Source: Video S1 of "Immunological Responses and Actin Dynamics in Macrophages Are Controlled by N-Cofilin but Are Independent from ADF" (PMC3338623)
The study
The authors delete n-cofilin or ADF, two members of a family of F-actin depolymerizing proteins, in mouse macrophages and dendritic cells, and test what each protein does in cell behaviour and immune functions.

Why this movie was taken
It is the live-imaging part of the description of n-cofilin-deleted cells. Primary bone marrow-derived macrophages were transfected with LifeAct-GFP, which labels F-actin (shown in greyscale), and filmed 24-48 h later on plastic slides at 37°C with a widefield inverted microscope. Three panels: two mutant cells on the left (top and bottom, labelled "mutant"; n-cofilin deleted by interferon-inducible Mx1-cre) and a control cell on the right (labelled "wildtype"). No stimulus is mentioned for this recording. Images were taken at 30 frames/min (one every 2 s) for 5 min; the printed clock runs from 00:00 to 05:00 (min:s). The scale bar, printed in the wildtype panel, is 10 µm.

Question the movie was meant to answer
How are F-actin structures arranged, and how do they and the cell edge behave over time, in macrophages with and without n-cofilin?

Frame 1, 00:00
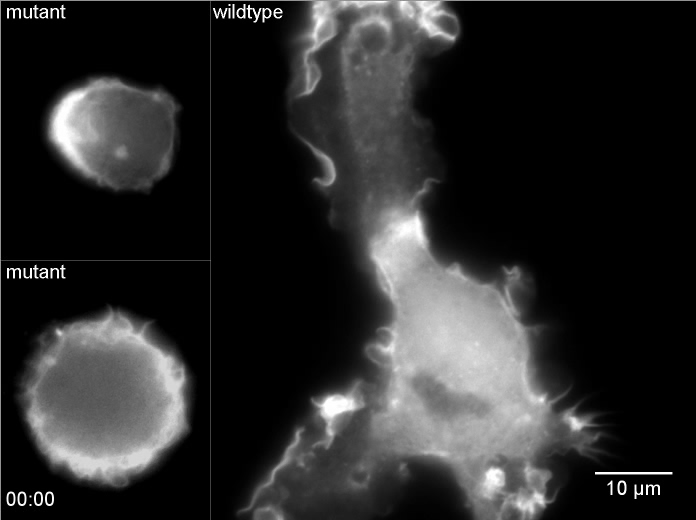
Macrophages crawl and sample their surroundings by continually building and dismantling F-actin. Filaments grow beneath the membrane, pushing out lamellipodia and ruffles, while ADF/cofilin proteins are known to sever and disassemble older filaments, returning actin monomers for new growth. The experiment removes n-cofilin and asks whether this turnover, and the shape and edge movement that depend on it, can continue, perhaps with ADF still acting. LifeAct-GFP reports where filaments lie, but LifeAct and cofilin compete for the same site on F-actin (PMC7717565), so losing n-cofilin could itself change the probe's brightness.

The control macrophage is well spread and elongated, its thick body extending into a broad, thin lamella that runs out of the field. It concentrates F-actin in narrow, curled ruffles along the lamella's margins, in a dense band across the neck, in looped folds at the lamella's visible end, and in fine spikes at the opposite side of the body. Inside the lamella's end it already holds a round dark space about 3 µm wide with an F-actin cap on one side, probably a fluid-filled vacuole such as a macropinosome. The bright body is hard to interpret, because widefield light adds up through its thickness and includes unbound probe.

Both mutant cells are compact and round, without an extended lamella. One has massed F-actin into a thick crescent on one side; the other carries a broad, ragged cortical band with short projections. These deposits fit filaments accumulating when disassembly is impaired, but a single frame shows arrangement, not turnover, and probe levels may differ between cells.

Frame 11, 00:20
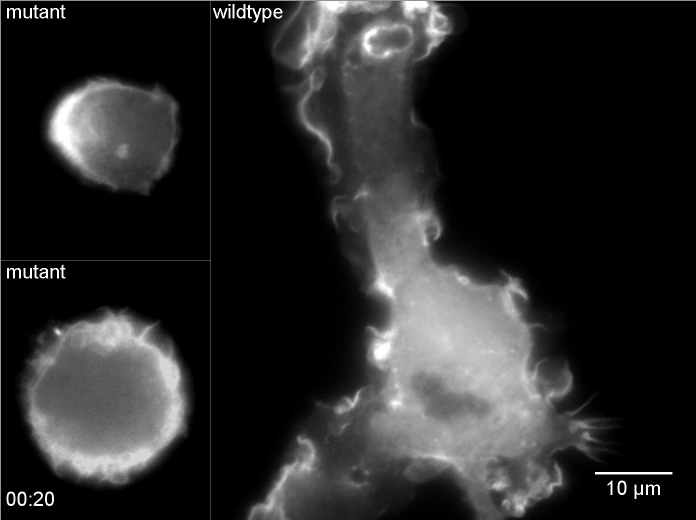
The control macrophage is probably fusing two vacuoles inside its lamella and then wrapping the product in F-actin. The round vacuole seen at the start and a second dark space beside it stand apart, with a thin partition between them, at 00:08. By 00:12 the partition is gone and bright F-actin spots mark the two ends of the junction. From about 00:14 an F-actin coat grows around the single dumbbell-shaped space, which is about 6 µm long at 00:20. One outline around both parts favours fusion over chance overlap, but no membrane is labelled. The coat therefore forms around an enclosed vacuole rather than around an open cup. Elsewhere in macrophages, closed phagosomes can likewise gain transient, Arp2/3-dependent actin shells, called flashes (PMC2920849).

At the cell edge, assembly and disassembly run side by side within seconds. The dense band across the neck fades as a curled ruffle forms at that flank, a bright clump on the lower extension thins to a wisp, and a looped ruffle beside the body collapses into a compact patch while a thin new loop rises near the spikes. Some fading could be folds tilting out of focus.

The mutants barely change outline. One keeps its thick crescent in place; the other gathers F-actin inward along part of its rim, around a small hollow. Loss of n-cofilin therefore has not frozen the cortex, but a persistent deposit need not mean its filaments are static.

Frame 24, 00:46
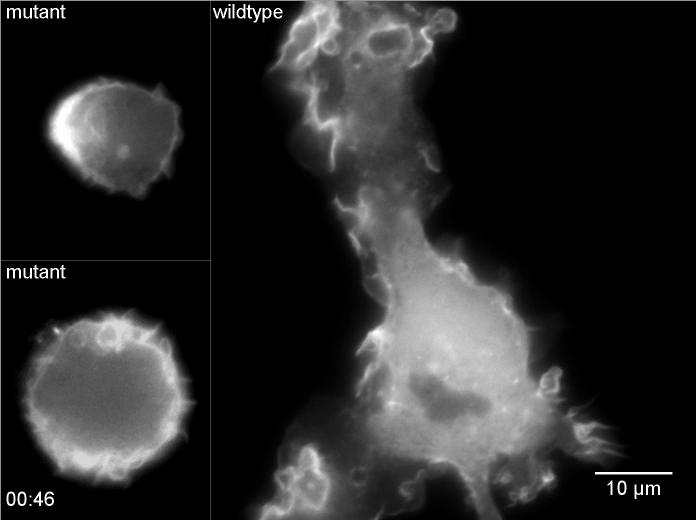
The control macrophage takes its fused vacuole through a whole pulse of F-actin coating. The coat peaks at about 00:30-00:34, stays strong until 00:38, then loses about two thirds of its gain by 00:46, while the dark space inside keeps its place and turns from a dumbbell into a smooth oval. Fusion followed by polymerization on the vacuole membrane, then disassembly, would produce this; cofilin-family severing could speed the loss, but this is not tested here. In other phagocytes, phagosomes must lose surrounding F-actin before lysosomes can fuse with them (PMC7744523), so clearing the coat may reopen the vacuole to further fusion.

Elsewhere, the curled neck ruffle tightens into a small ring and dissolves, while faint veils spread from both lamella margins and the smooth flank ruffle buckles into a zigzag. The lower extension folds its edge into a large, lobed F-actin loop from about 00:30, and the rear spikes bend and bunch.

The rounder mutant resolves its inward folds into a bright ring with a fainter one beside it, so without n-cofilin it can still build ring-like structures; ADF may help. The other mutant's crescent persists, and neither cell extends a lamella.

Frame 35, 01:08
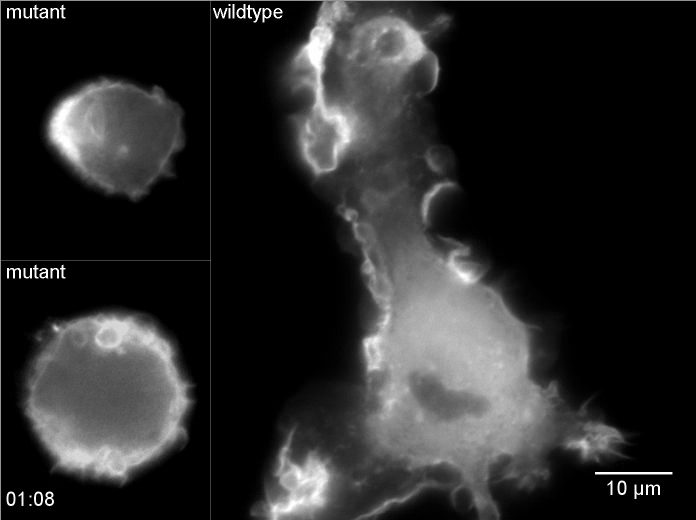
The control macrophage is turning thin membrane sheets into closed folds, probably by renewed F-actin assembly along their rims. The faint veil on one lamella margin gains a filament-rich border, meets the neighbouring zigzag ruffle by about 01:04 and becomes a bright loop roughly 6 by 8 µm, resembling a macropinocytic cup. On the opposite margin, a small smooth lobe swells out, a curved F-actin fold rises near the neck, and a flank ruffle lifts, curls back and condenses, all within about 20 s. The lower extension meanwhile packs its lobed loop into a dense clump.

Inside the lamella, the fused vacuole rounds up to about 3 µm, as surface tension would make it do once an actin coat lets go. It then gains F-actin a second time: the coat is lowest near 00:48, rises from about 00:56 and peaks near 01:04, about half a minute after its first peak and weaker. Repeated assembly and disassembly on one organelle fits the actin flashes known from macrophage phagosomes. The dark interior looks smaller at the peak, probably because F-actin lies over it.

In the rounder mutant, the bright ring becomes complete and stays in place. Slow filament disassembly might hold it there, but continuous turnover could too. The other mutant keeps its crescent, begins to resolve a fold along its inner side and bends small edge projections.

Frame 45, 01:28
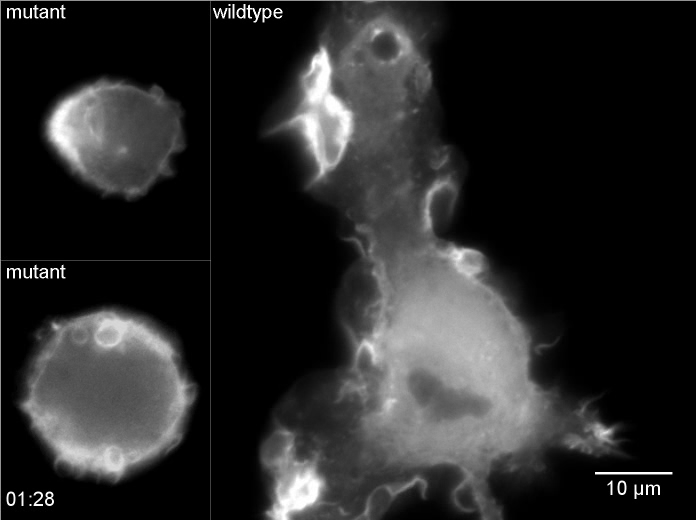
The control macrophage is closing several ruffles into compact folds while starting new protrusions, so its F-actin is being redistributed along the edge rather than simply lost. The body-flank ruffle closes into a ring by about 01:18 and then shrinks, and the curved neck fold bends into a hook. The large marginal loop narrows and brightens as its corners draw out into points, possibly because actomyosin tension and continued assembly pull its walls together. Meanwhile the zigzag ruffle beside the body thins, and a smooth, F-actin-poor lobe swells past it from about 01:22, either a thin lamellipodial sheet or a bleb-like bulge.

At the lamella's end, the fused vacuole sheds its second F-actin coat, leaving a few bright spots on its rim. Its interior becomes darker and sharper at a nearly constant width of a little over 3 µm, as expected for enclosed fluid that excludes the probe once filaments no longer lie over it.

The rounder mutant keeps its bright ring and resolves another small one at the opposite rim, so assembly continues locally without n-cofilin. The other mutant's crescent persists.

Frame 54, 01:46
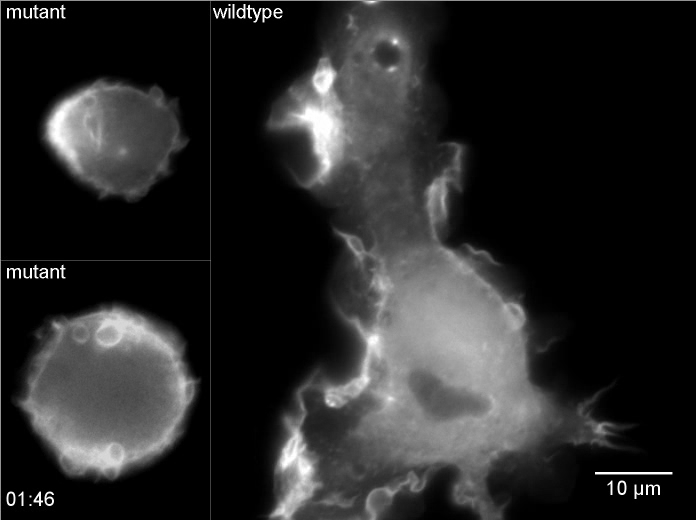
The control macrophage is closing and dismantling folds within seconds while pulling its margin inward. Its large marginal loop loses its open centre by about 01:40, as if the walls had met, and a faint sheet then spreads between its points. The neck hook closes into an oval, then flattens and reopens as an angular ruffle, so closing into a loop does not commit a fold to uptake. Below the body, the broad convex veil draws back to a concave edge as faint wisps condense into a bright ruffle, probably through membrane folding plus new assembly. The flank ring dissolves while a small new one rises nearby.

At the lamella's far end, the dark vacuole keeps its size but trades most of its surrounding F-actin for a few bright spots, consistent with patchy coat loss from a macropinosome.

The rounder mutant retains its rings. The other keeps its crescent but sharpens an inner fold into a narrow loop, so its actin is also not frozen.

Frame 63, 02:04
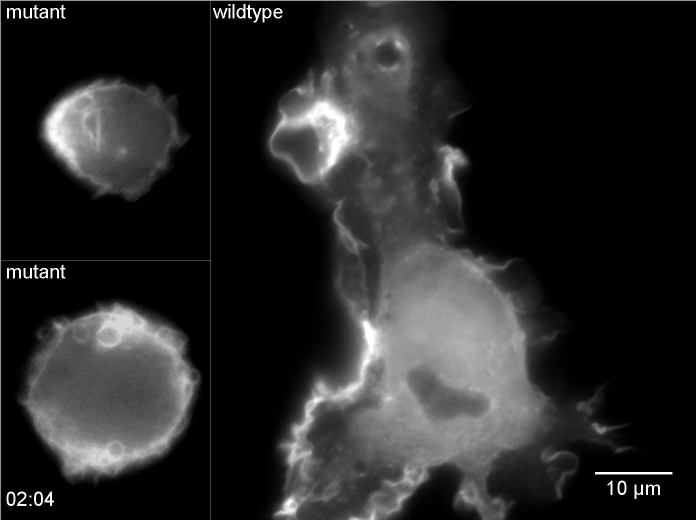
The control macrophage is converting the faint sheet beside its collapsed marginal loop into a new, larger cup-like fold. The sheet's free edge gains a continuous F-actin border by about 01:56, while the old clump opens into a thick, curved inner wall, enclosing a dark space roughly 6 µm across. New polymerization along the membrane rim is probably what builds it, perhaps partly fed by monomers from dissolving folds, such as the small ring next to it and the flank ring on the body. Whether the cup will seal is unknown.

Nearby, the neck ruffle condenses toward its outer tip, the flank lobe narrows against the body, and the lower extension's clumps spread into a continuous ruffled border. The vacuole loses its bright spots without changing size, supporting patchy coat loss.

The rounder mutant keeps its main ring but loses part of the opposite cluster and raises small loops at its rim, so without n-cofilin some structures still turn over. The other mutant's crescent persists as its inner loop reshapes.

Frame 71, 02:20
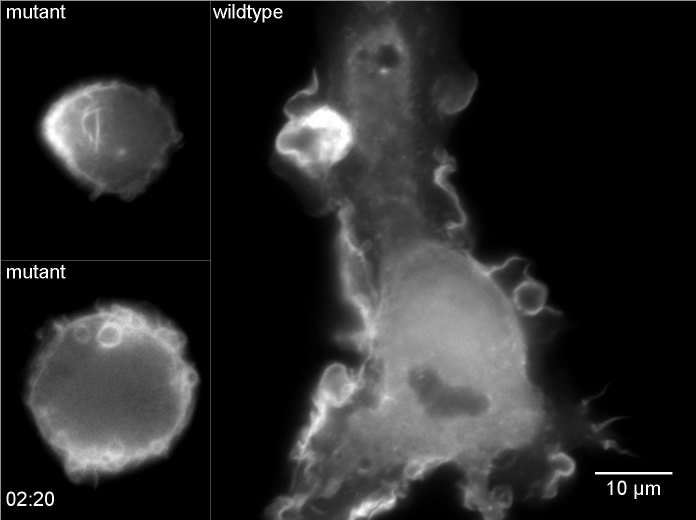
The control macrophage is completing the cycle from sheet to fold in several places, each within about 10 s. Along the concave margin beside the body, its dense F-actin ruffle dims as a faint veil spreads outward by about 02:12. The veil gains an F-actin border, then separates into a curled loop on the lower extension and a short tuft at the body by 02:18. This fits new polymerization at the membrane rim followed by fold-back, perhaps using monomers from the dissolving ruffle. On the opposite flank, a faint lobe becomes a sharp ring about 4 µm wide.

The large marginal cup constricts, its dark interior shrinking to roughly 3-4 µm as the F-actin wall thickens inward, though sealing is not visible. The far-end vacuole briefly regains bright spots, so its coat loss is not simply one-way; renewed actin patches are possible.

The rounder mutant keeps its main ring while small rim loops fade, and the other opens its inner fold and shortens edge projections beside a persistent crescent. Without n-cofilin, remodelling continues, but these cells still extend no broad sheets.

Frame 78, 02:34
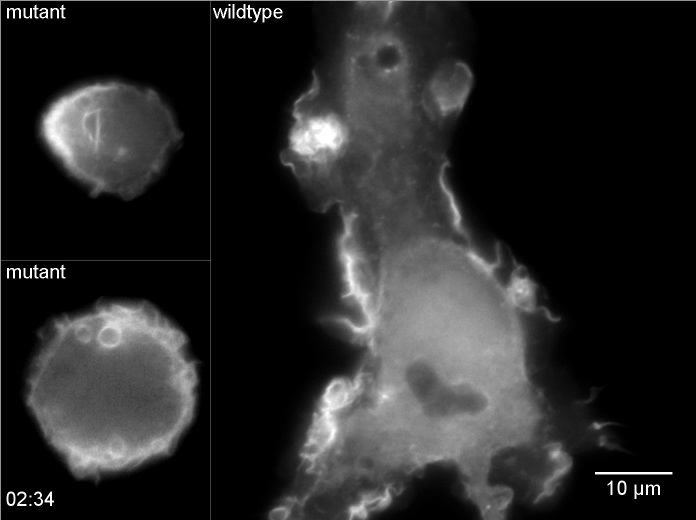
The control macrophage is constricting two cups by filling their interiors with F-actin, perhaps as rim contraction and continued polymerization draw the walls together. The marginal cup's dark space shrinks steadily and is gone by about 02:32, leaving a dense, mottled clump about 7 µm wide. The flank ring gains bright internal spots by 02:28, then tightens to about 3 µm. Neither leaves a visible vacuole, so collapse without uptake is possible, although dense F-actin could hide a small one.

The cell also pulls the hooked neck ruffle into a straight, sharp line by 02:28 and condenses the body-flank veil into a narrow ruffle, suggesting tension or fold-back. Meanwhile, it gives a faint lobe near the lamella's end an F-actin border, starting another cup-like fold. The far-end vacuole holds its size as its bright spot fades, so that actin patch was transient.

The rounder mutant keeps its paired rings while a side-rim loop fades. The other mutant's crescent and inner loop hardly change, consistent with slower remodelling of these structures.

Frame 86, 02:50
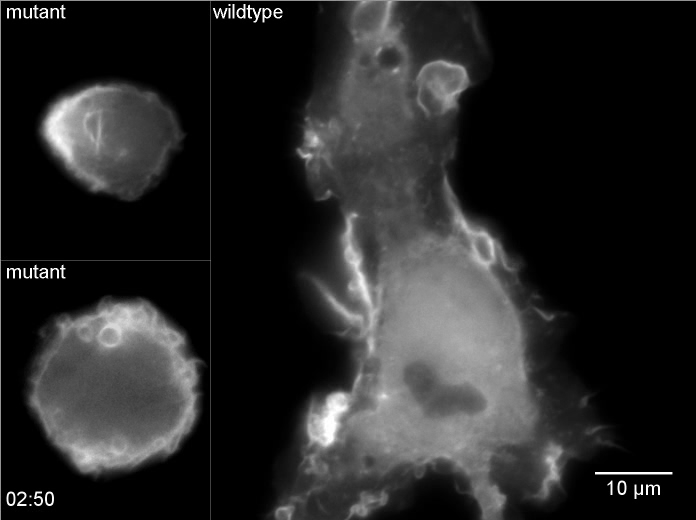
The control macrophage is now dismantling the dense F-actin left by its two collapsed cups. The marginal clump erodes from its inner side and shrinks from about 7 µm to a few spots in 16 s, while the flank ring is gone by about 02:44. Filament severing and depolymerization, steps cofilins are known to promote, probably drive this. No vacuole emerges from either, so collapse without uptake now looks likelier, though a tiny or out-of-focus one could be missed.

Assembly continues elsewhere. A fold at the body's shoulder closes into a ring by 02:40, the lobe near the lamella's end gains a nearly complete F-actin border about 6-7 µm across, and a new loop and a faint veil appear at the far end. Loops on the lower extension condense into a dense clump, perhaps the next collapse.

The rounder mutant still holds its main ring, and the other its crescent and inner loop, while its short edge projections retract. Their persistence contrasts with the control's rapid clearance, but does not measure filament turnover.

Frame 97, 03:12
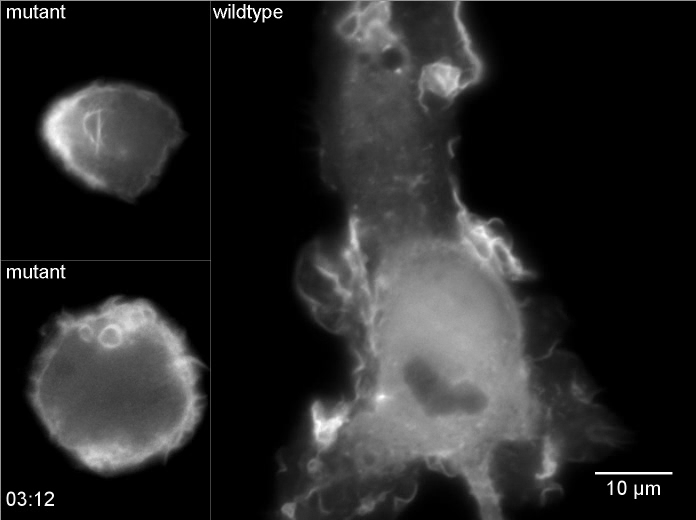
The control macrophage clears old folds while extending fresh membrane beside them, so protrusion and disassembly remain locally coupled. The collapsed marginal cup's last F-actin spots are almost gone by 03:00, and the lower extension's dense clump erodes to an angular remnant, supporting rapid filament breakdown. The bordered lobe near the lamella's end creases inward and condenses from about 7 to 5 µm, while the faint veil beyond it gains a strong F-actin border from about 02:58, probably by new polymerization at its edge. The shoulder ring acquires a second loop, then both crumple into a dense, folded ruffle.

On the opposite flank, a rounded, F-actin-poor lobe swells out from about 03:00 as the straight ruffle inside it breaks into strands. Faint sheets also spread among the rear spikes. The far-end vacuole persists but has narrowed by roughly a tenth since 01:28, to a little under 3 µm. Macrophage macropinosomes shrink as ions and water leave them (PMC9203271), so this slow loss supports that identity.

The rounder mutant keeps its paired rings but loses the small opposite-rim ring; the other's crescent and inner loop barely change. Remodelling without n-cofilin therefore continues selectively, but with little change in cell outline.

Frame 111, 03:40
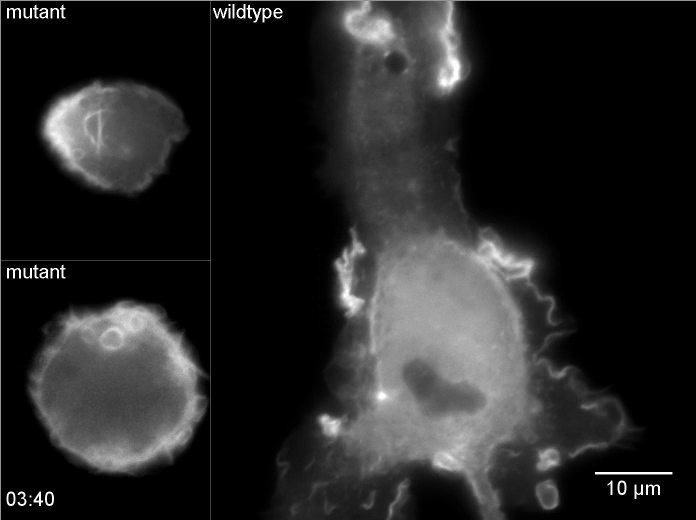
The control macrophage is folding back one set of protrusions while reinforcing another, so its edge activity shifts around the cell rather than stopping. The rounded flank lobe crumples inward, gathering its F-actin strands into clumps by about 03:26 and then a narrow, dense ruffle roughly 10 µm long. Loss of adhesion and contraction could pull the membrane back, with continued assembly adding to the brightness. A faint new veil spreads just behind it from about 03:30. Among the rear spikes, faint sheets gain a continuous, wavy F-actin border, probably by polymerization at their edges, and a small ring forms nearby by 03:22. Near the lamella's end, the condensed lobe merges with the bordered veil as that margin draws inward. The lower extension's remnant keeps shrinking, consistent with disassembly, while the vacuole persists.

The rounder mutant keeps its main ring but nearly loses the smaller partner. The other retains its crescent and inner loop, and forms a new small ring, about 2 µm wide, beside the crescent from about 03:34, while one pointed edge projection shortens. Without n-cofilin the cell can still assemble such a structure within seconds, but it produces no broad sheet.

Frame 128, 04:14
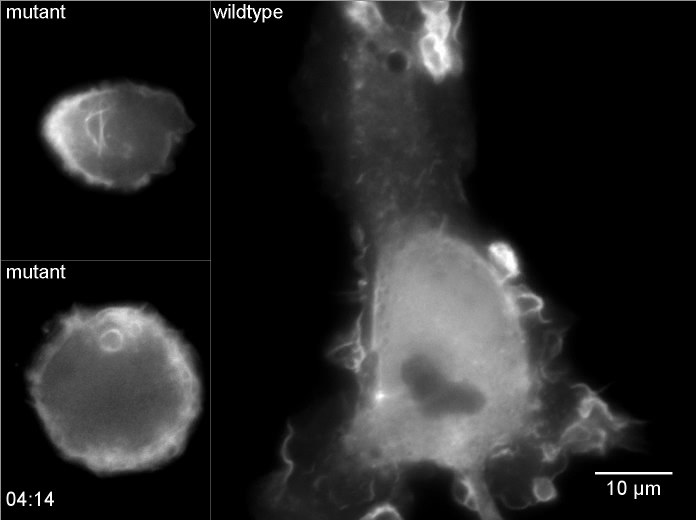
The control macrophage is breaking down one ruffle while compacting another, so neighbouring parts of its edge are at different stages of the same cycle. The flank ruffle, about 10 µm long, thins from 03:46, breaks into strands and leaves only spots by 04:14, consistent with filament severing and depolymerization. The veil behind it gains F-actin folds by 03:52 and then crumples into a spiky cluster. The shoulder ruffle closes around a small hollow by 03:52, then fills and tightens to a dense clump about 4 µm long, while the wavy border beside it draws into a loop. The rear sheet folds back on itself, probably as adhesion fails and tension pulls it in.

The lamella also widens with faint, F-actin-poor sheets along both margins, clearest after 03:56, so retraction at some edges accompanies spreading at others. The vacuole persists.

The rounder mutant holds its main ring while the smaller partner all but disappears. The other keeps its crescent, but the small ring beside it fades by about 04:14, roughly 40 s after it formed, so disassembly of some structures is not blocked. Its inner loop frays and a pointed projection lengthens slightly: local remodelling without spreading.

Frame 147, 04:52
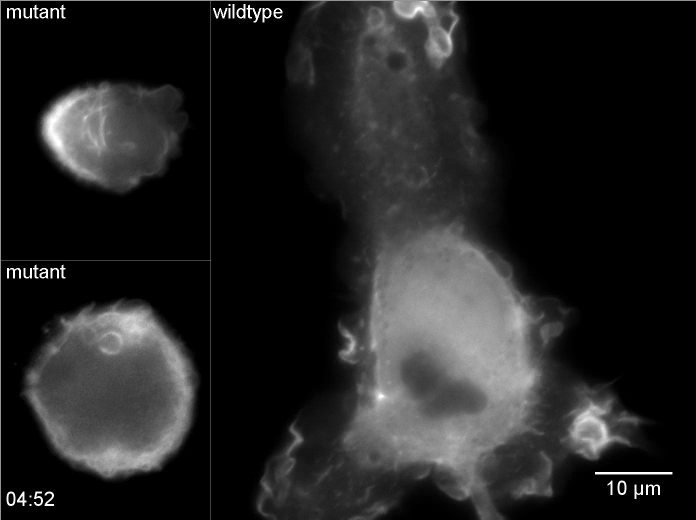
The control macrophage takes its compacted folds apart and spreads new sheets nearby, repeating the build-and-clear cycle. The dense shoulder clump dims from about 04:20, shows a hollow by 04:32 and is only a faint loop by 04:52, consistent with severing and depolymerization, though flattening against the body would also dim it. Its neighbouring loop sinks into the cortex as a thin veil spreads beyond it. Among the rear spikes, a folded sheet curls up from about 04:40 into a sharp F-actin ring roughly 4-5 µm wide, another cup-like structure, while the small ring nearby opens into a sheet, so closure is again reversible. The lamella keeps widening and begins folding its new margin.

One mutant puts out small, rounded, F-actin-poor lobes opposite its persistent crescent, either blebs or tiny lamellipodia, so its edge can still protrude without n-cofilin. The rounder mutant's main ring weakens on one side at unchanged width, its small partner faintly returns by about 04:46 and its rim becomes spikier: the main ring is long-lived, not fixed. Neither spreads broadly.

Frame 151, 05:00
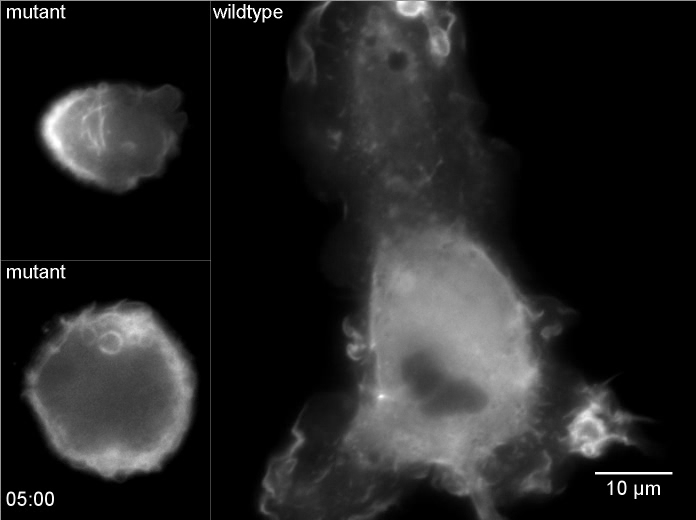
The control macrophage ends the recording still turning its folds over. The rear F-actin ring, sharp at 04:52, narrows and becomes angular as its wall thickens, resembling the earlier cups that collapsed, although sealing remains unresolved. The faint shoulder loop is gone by 05:00, merging into the cortex, while the spiky flank cluster curls into small loops. The lamella gains an F-actin border along a folded margin and spreads thin, F-actin-poor sheets near the neck and opposite margin, so polymerization and protrusion continue. A diffuse patch brightens in the body in the last few seconds, too late to identify. The vacuole persists at about 2.5 µm, roughly half its 01:28 volume if it is a sphere, as expected of a maturing macropinosome losing fluid.

In the rounder mutant, the main ring remains with its faint partner beside it. The other mutant keeps its crescent and rounded lobes.

Over five minutes, both mutants remodel F-actin locally, so turnover is not abolished, possibly because ADF still acts, yet neither extends a broad lamella. This fits n-cofilin supporting fast disassembly and spreading, but three cells cannot establish it.

